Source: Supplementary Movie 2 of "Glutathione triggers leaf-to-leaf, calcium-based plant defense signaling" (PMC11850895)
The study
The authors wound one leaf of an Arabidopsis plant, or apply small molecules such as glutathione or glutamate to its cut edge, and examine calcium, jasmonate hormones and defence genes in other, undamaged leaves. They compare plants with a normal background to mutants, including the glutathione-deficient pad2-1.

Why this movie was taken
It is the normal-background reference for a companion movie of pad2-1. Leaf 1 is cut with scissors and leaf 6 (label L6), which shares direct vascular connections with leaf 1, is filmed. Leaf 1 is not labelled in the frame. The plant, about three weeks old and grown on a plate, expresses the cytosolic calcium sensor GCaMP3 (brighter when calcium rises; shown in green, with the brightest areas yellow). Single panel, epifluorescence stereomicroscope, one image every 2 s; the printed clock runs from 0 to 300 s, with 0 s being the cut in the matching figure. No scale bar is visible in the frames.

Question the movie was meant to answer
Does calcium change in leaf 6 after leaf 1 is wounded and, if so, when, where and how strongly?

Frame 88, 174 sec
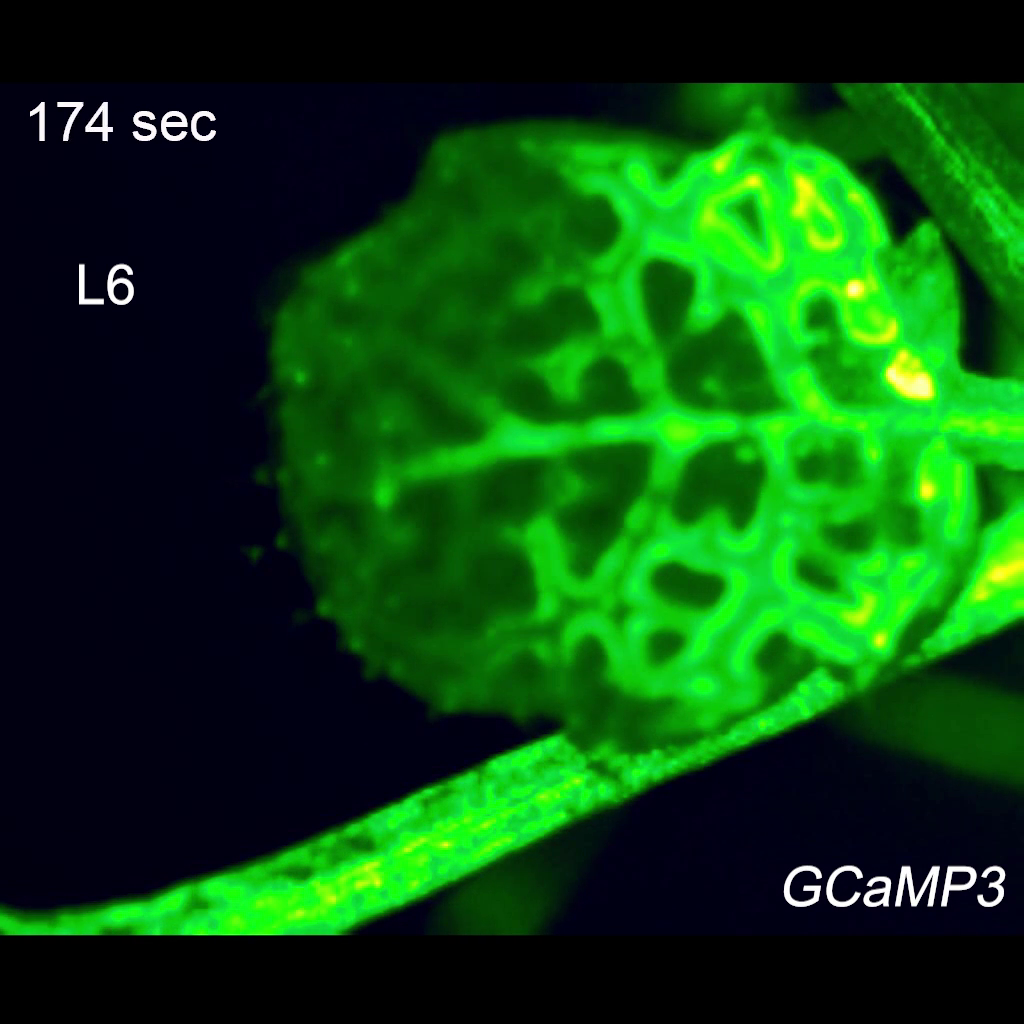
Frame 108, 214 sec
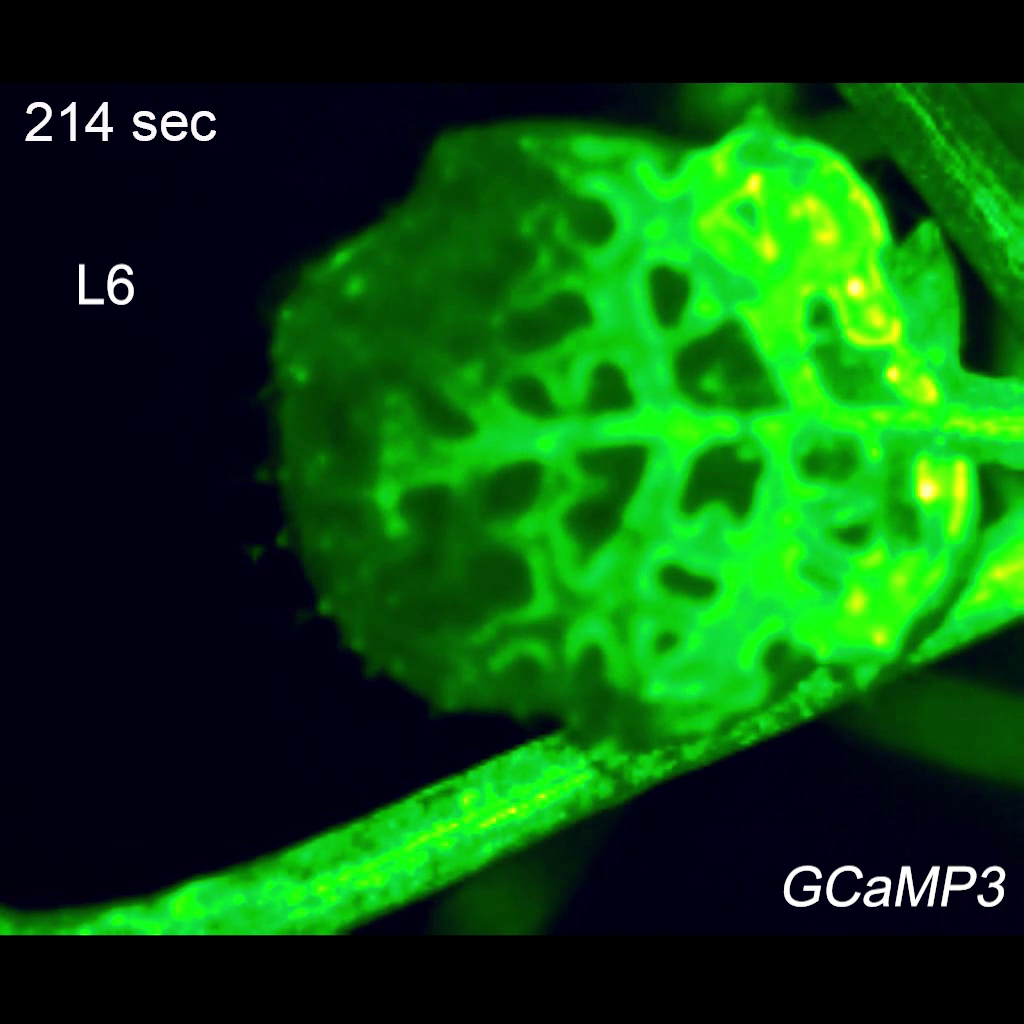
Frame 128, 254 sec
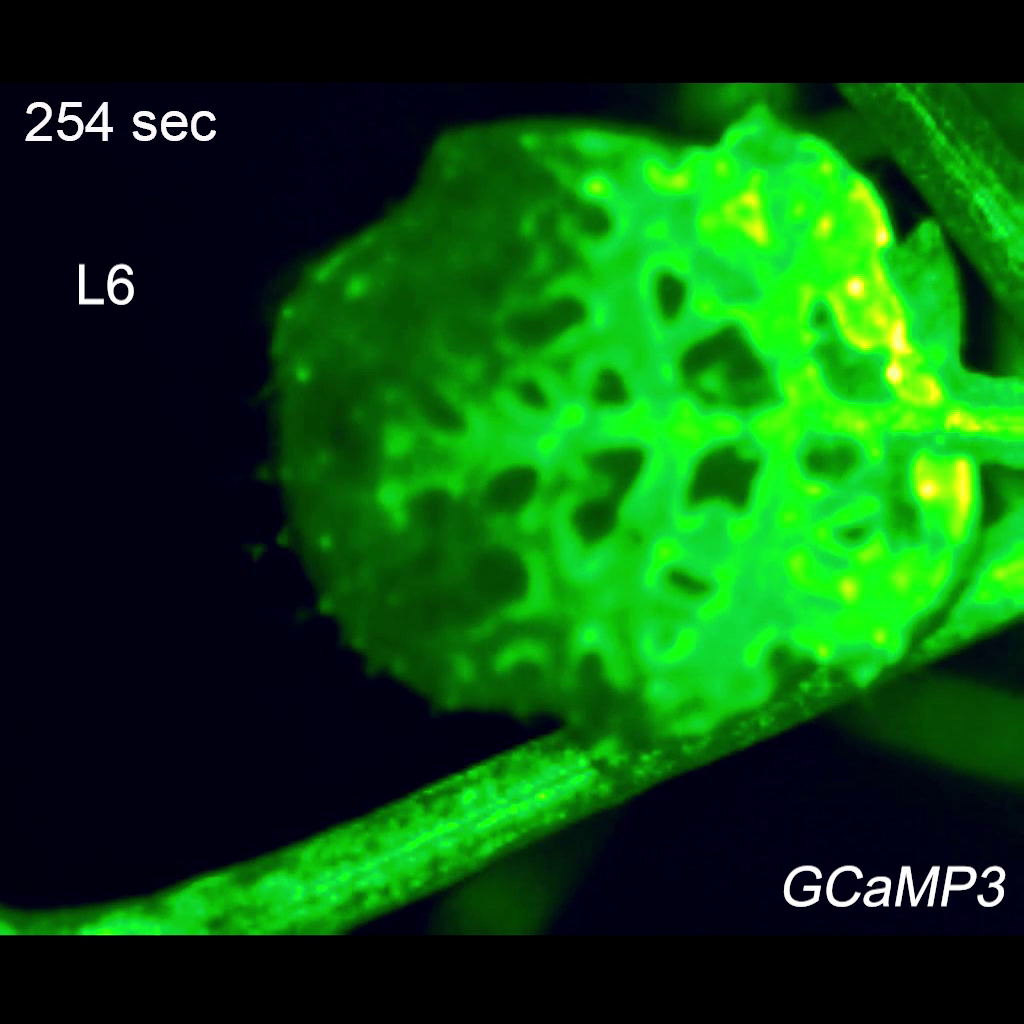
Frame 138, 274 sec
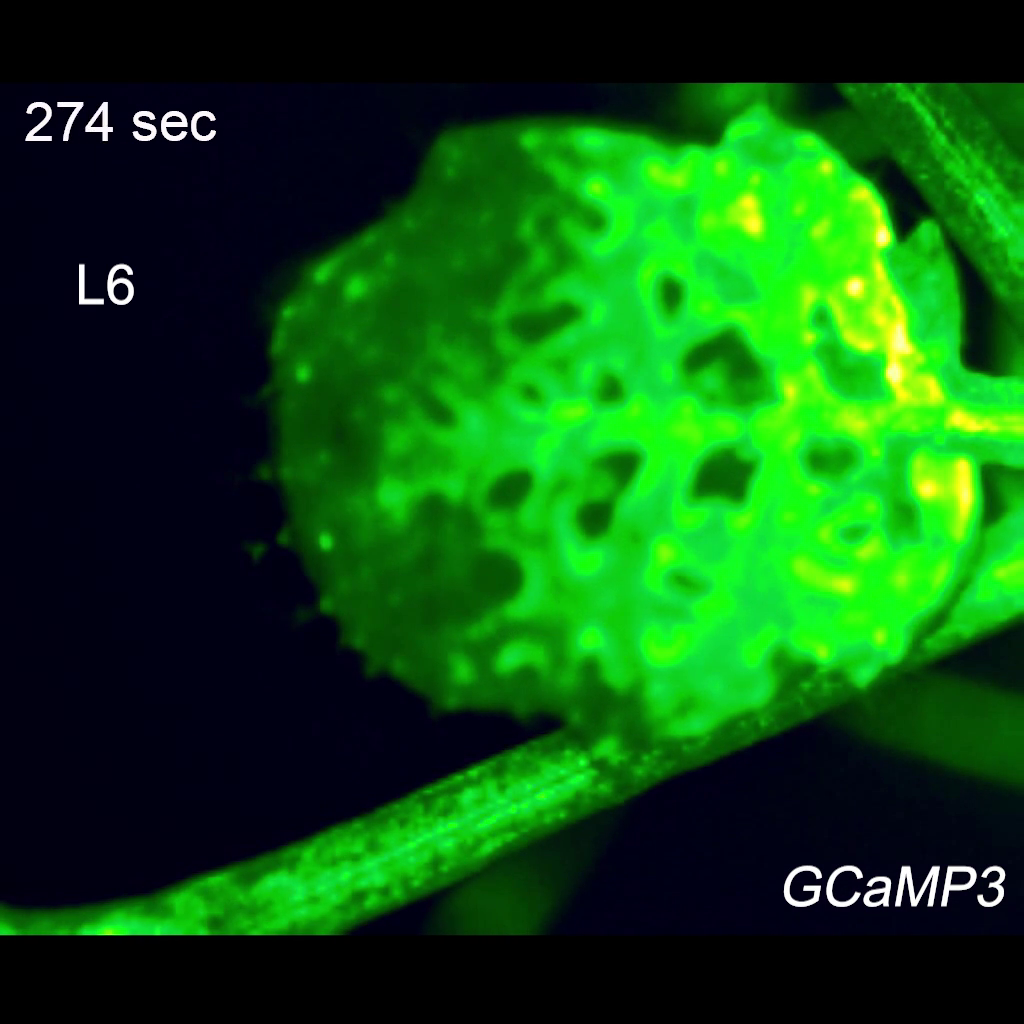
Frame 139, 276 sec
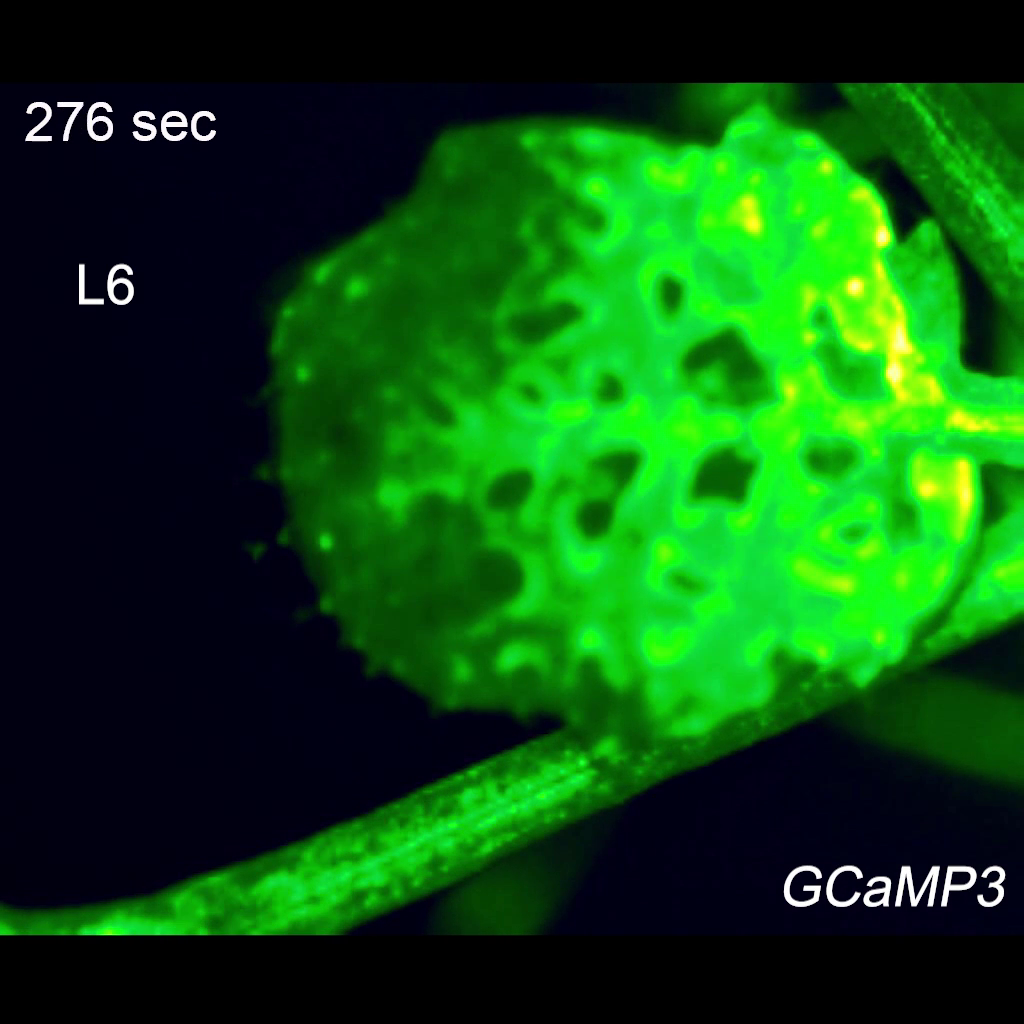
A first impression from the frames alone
Second calcium phase stops at a fairly sharp transverse boundary that the first wave crossed freely; possible match to the sink-source transition. Seen: by about 110 s the first wave lights veins to the tip. The distal half then clears, and from about 148 s only the proximal half enters a sustained phase. Its distal edge lies across the blade and moves little from about 200 to 300 s, while the tip stays dim. Signal simply weakening with distance would more likely give a smooth gradient. Known: in young leaves phloem import and symplastic unloading are lost from tip to base, so one leaf can have a source tip and a sink base. Inference: the fast wave may use the whole vein network, while the slow phase occurs only where a phloem-borne cue is unloaded or plasmodesmata stay open. This would also explain why its reach varies between plants, through leaf age. The notes considered only weakening and refractoriness.

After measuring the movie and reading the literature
Late leaf calcium signal favours the leaf base
After a distant leaf is cut, a first calcium wave crosses the whole young leaf and a slower second rise is strongest toward the base in both wounded normal leaves measured, but its edge looks step-like in only one of them and was still creeping towards the tip, so a fixed import boundary inside the leaf is not shown.

First, what went against the claim. No phloem marker was imaged, so the proposed sink-source boundary cannot be tested here. The step-like edge appears in 1 of 2 measured wounded normal leaves, and the edge moves.

When leaf 1 is cut, leaf 6 responds twice. The first wave runs to the tip and fades by about 134-166 s on the movie clock; a slower, sustained rise follows. The first reader was right that it is base-biased: +96 to +125 display units in the basal half, +31 at s 0.78 and +17 near the tip. This survives division by baseline, and a step fits the axial profile better than a line or an exponential.

But the edge is a lobed front, far along the midrib and lagging at the sides. Its apparent local sharpness mostly disappears against a control: a smooth gradient with leaf texture, measured the same way, looks nearly as steep. Between 202 and 298 s the bright area grows from 53% to 71% of the blade, and the tip stays above rest.

The second wounded leaf (Movie 8), of similar length, shows the same two phases and base bias, but its second rise reaches the tip as a nearly smooth gradient. A third, a still in Supplementary Fig. 9c, looks filled. Base bias appears in 3 of 5 other movies; glutamate is mixed and pad2-1 barely rises in the blade.

I favour, at about 45%, graded supply of an agonist from the petiole, leaking from basal veins. In the main leaf tissue farther from veins rises later; in Movie 8 it does not. First-wave strength is a poor predictor of the late signal in both leaves, so stimulus strength is not shown to set its reach. A competence gradient along the leaf (about 25%) fits the strong effect of position. The sink-source form fits the direction of leaf maturation but not minute-scale movement, Movie 8, or the published finding that closing plasmodesmata leaves wound calcium waves unchanged.

The source paper pictures the pattern in Fig. 1f and plots the two-phase mean in Fig. 1g, but averages over the whole leaf. Its glr3.3 trace rises without an early peak while glr3.6 peaks without a later rise, hinting that the phases are separable. I found no comment on where the second phase lies. What is seen is the pattern, in two leaves; its cause is untested.

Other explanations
1) Sink-source / phloem-unloading boundary (first reader), about 10%. No test of it was possible: no phloem tracer. For: direction is right (leaves mature tip to base); leaf about 3 mm long by the Fig. 1f bar (by eye). Against: the edge moves within 100 s; Movie 8, a leaf of similar length (by eye), shows a second rise to the tip (+133 at s 0.66, +77 at s 0.90); the Supplementary Fig. 9c leaf looks filled; 2 of 2 GSH-treated leaves in Movie 3, one expanded and long-petioled, keep late signal at the base, though their sink/source state is unknown and this may be persistence; induced plasmodesmal closure left wound waves unchanged.

2) Base-to-tip gradient in tissue competence without phloem import, about 25%. For: base bias recurs; position predicts late signal better than first-wave strength (rho -0.77 and -0.78 in the two leaves). Against: the baseline gradient lies mostly in the basal third; Movie 8 reaches the tip.

3) Distal refractoriness after the first wave, about 12%. For: first-wave strength correlates negatively with late signal in mid and distal Movie 8. Against: Movie 8 tip was hit harder yet rose again; in the main leaf the correlation is positive.

4) Display, focus or scatter artefact, about 8%. Contour sharpness largely is one. Against for the base bias itself: first wave visible in the same distal pixels, small drift, survives baseline division.

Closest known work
Nearest: the source, PMC11850895 (opened by keyword, figures viewed), which pictures the event and plots its two-phase mean. Left as new: only the position measurement (base bias, moving lobed front, no step in Movie 8).
- PMC9586480 (opened): vein waves by bulk flow, then slower diffusion of amino acids from veins; induced plasmodesmal closure has no effect. No base-limited second phase in the passages read.
- PMC12411437 (opened): spread of wound calcium out of first- to third-order veins is reduced in cngc2 and cngc4. No base-tip boundary seen.
- PMC9467654 (opened): tip-to-base maturation of Arabidopsis leaf veins; no calcium comparison in the passages read.
- PMC10582025 (opened): leaf-volatile calcium; nothing relevant found.
- PMC5601289 (abstract only): chemical agents in xylem mass flow propagate variation potentials.

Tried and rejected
- Contour-aligned sharpness: withdrawn, because a smooth gradient plus texture gives almost the same drop.
- Fixed stopping line: rejected by area growth after 200 s.
- First-wave strength as cause: weak in the main leaf, absent or negative in Movie 8.
- Outward spread from veins as general: ordered in the main leaf, not in Movie 8.
- Base brightness alone: step survives baseline division.
- Drift: about 7 px. Off-tip haze constant; haze inside the leaf untested.
- Leaf size as a stand-in for maturity: the two wounded leaves are similar in length, so it does not separate them.
- Movie 8 registration jumped by tens of half-pixels between its first reference and later frames; its baseline comes from frames 34-37, after that jump.
- My first count of 4 of 5 movies with base bias was too high; it is 3 of 5.

